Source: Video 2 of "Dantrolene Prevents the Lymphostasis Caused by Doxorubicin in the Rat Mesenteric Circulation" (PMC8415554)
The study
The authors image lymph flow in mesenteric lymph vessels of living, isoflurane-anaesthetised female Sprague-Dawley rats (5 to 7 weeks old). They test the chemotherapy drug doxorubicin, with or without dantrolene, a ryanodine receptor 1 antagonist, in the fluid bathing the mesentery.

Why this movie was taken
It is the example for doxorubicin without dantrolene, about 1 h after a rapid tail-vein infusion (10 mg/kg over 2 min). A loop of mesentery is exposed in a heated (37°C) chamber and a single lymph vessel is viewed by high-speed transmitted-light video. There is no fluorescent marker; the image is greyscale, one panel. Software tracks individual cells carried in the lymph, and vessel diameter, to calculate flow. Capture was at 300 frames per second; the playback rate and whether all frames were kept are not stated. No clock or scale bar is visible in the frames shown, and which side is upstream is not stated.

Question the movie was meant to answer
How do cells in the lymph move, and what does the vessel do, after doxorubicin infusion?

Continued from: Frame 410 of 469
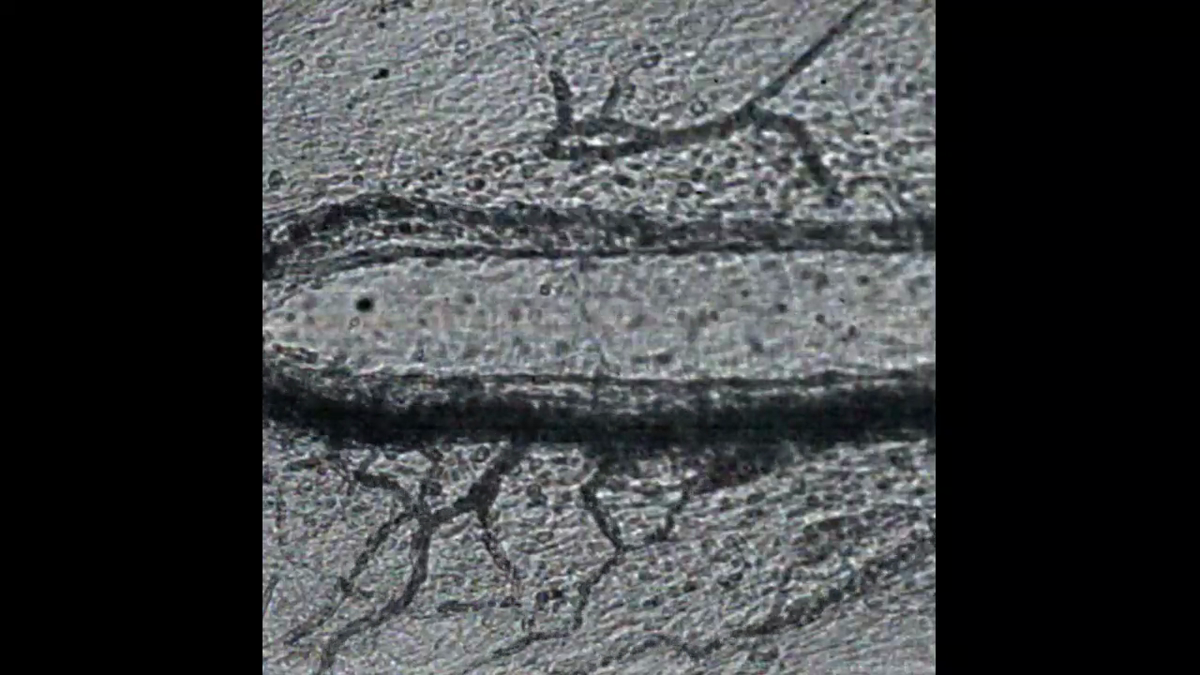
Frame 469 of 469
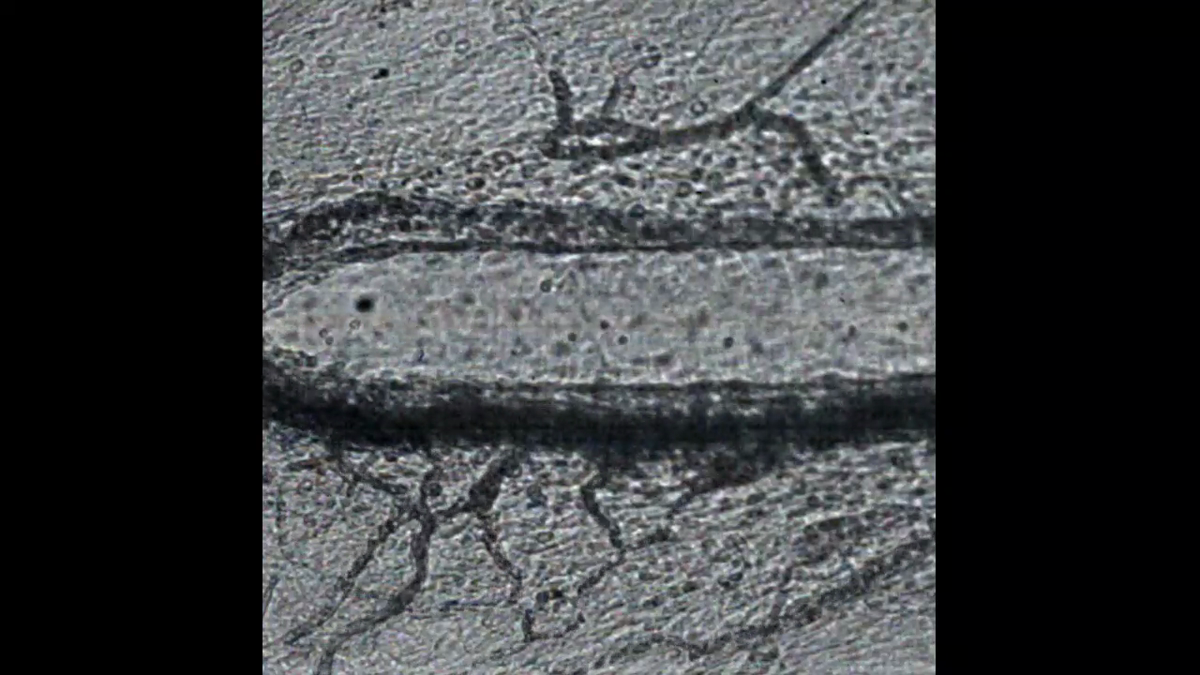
The vessel ends the movie between beats, with slack muscle, slow filling and no third squeeze. Its waist widens gradually by a further 13 to 14% and the stretch beyond by about 6%, and the ring-shaped cell and nearby upper wall shift outward while the fixed dark body stays put. Mid-segment is now about 13 to 15% narrower than just before the second squeeze, nearly the same width as at this delay after the first, so recovery keeps its course from beat to beat. The creep is probably passive stretch by incoming lymph, or the last loss of tone.

Fresh cells keep arriving from the narrowed end, at an uneven pace: about two-fifths of a lumen width per frame at first, slower by about frame 435, quicker again at about 443, then steadily slowing to little more than a tenth, as expected if the driving pressure is easing. No reversal is seen.

Pale gaps come and go in the large lower blood vessel, probably plasma between red-cell streams.

After doxorubicin, this segment has squeezed and relaxed twice without locking in tone. The third beat may simply not be due yet, and without a pre-drug recording, weakened pumping or slower flow cannot be judged.

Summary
Collecting lymphatics pump lymph by rhythmic, calcium-driven squeezing of wall muscle, with valves generally limiting backflow. Real times are uncertain. The two squeezes begin about 256 frames apart, about 0.85 s if every frame were kept; an isolated lymphatic beat about 15 times a minute (PMC8357335), so frames were probably skipped.

The segment starts open and slowly filling, with lymph drifting forward, stalling, surging (28–45), slipping back (53–67) and recovering. It squeezes from frame 83; the waist reaches about half its width by 102–105, the far stretch about three-quarters. Lymph first leaves as though the inlet were shut, then from about 90 streams in from behind while the wall still shortens. Relaxation spreads from the far stretch by 117 to the waist by 129–156, and slow filling continues to 300. Forward flow fades almost to a stall by 261–271. Two pulses from behind follow, at about 273 and 301, and the second stretches the wall by about 5%.

A second squeeze from frame 339 repeats the backward slip (335–338), sealed ejection (to 347), inflow (from 348) and far-to-waist relaxation (365–410). Filling continues to 469, without a third squeeze.

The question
The movie answers what cells and vessel do, but only partly what doxorubicin changes. Lymph cells move in pulses: surges, stalls and short backward slips before each squeeze (frames 1–82, 273–338), acceleration as the walls close (83–97, 339–351), then forward passage of varying speed during relaxation (97–272, 351–469). Their net travel is away from the narrowed end, probably downstream.

The vessel contracts and relaxes twice to similar depth and recovers along nearly the same course, reaching about 87% of its pre-beat width some 130 frames after onset and regaining all of it before the second squeeze. So the drug has neither abolished pumping nor locked this segment in tone. A companion recording that looks like the same site has more crowded lymph, to-and-fro drift and one squeeze of roughly similar depth, but its treatment is not stated. Weaker squeezes, slower flow, altered resting diameter or beat rate therefore cannot be judged without a labelled pre-drug recording, reliable timing and more beats.

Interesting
1. Lymph surges in, stalls and slips backward before both squeezes; the inlet then seems sealed for about eight frames before inflow resumes mid-squeeze. Backflow may close a valve that a contracting neighbour later reopens. I am fairly sure of the sequence, but unsure of the valve, since no leaflets are visible. Imaging the inlet and the segment behind it, with pressure measured on both sides, would test this.

2. The same waist tightens most and opens late in both beats (97–156, 347–410). Its muscle may be denser, slower to clear calcium, or less stiffly supported. The repeated pattern is clear, its cause a guess, and a doxorubicin effect is possible. Calcium imaging before and after the drug, followed by muscle staining, could separate these.

3. Flanking blood vessels move with the lymphatic wall, while nearby capillary columns lengthen and break up. Shared connective tissue probably transmits the movement; whether pumping alters capillary flow is uncertain, as the gaps show no clear link to the beat. Recording red-cell entry over many beats, with pumping pharmacologically stopped and restarted, would test it.

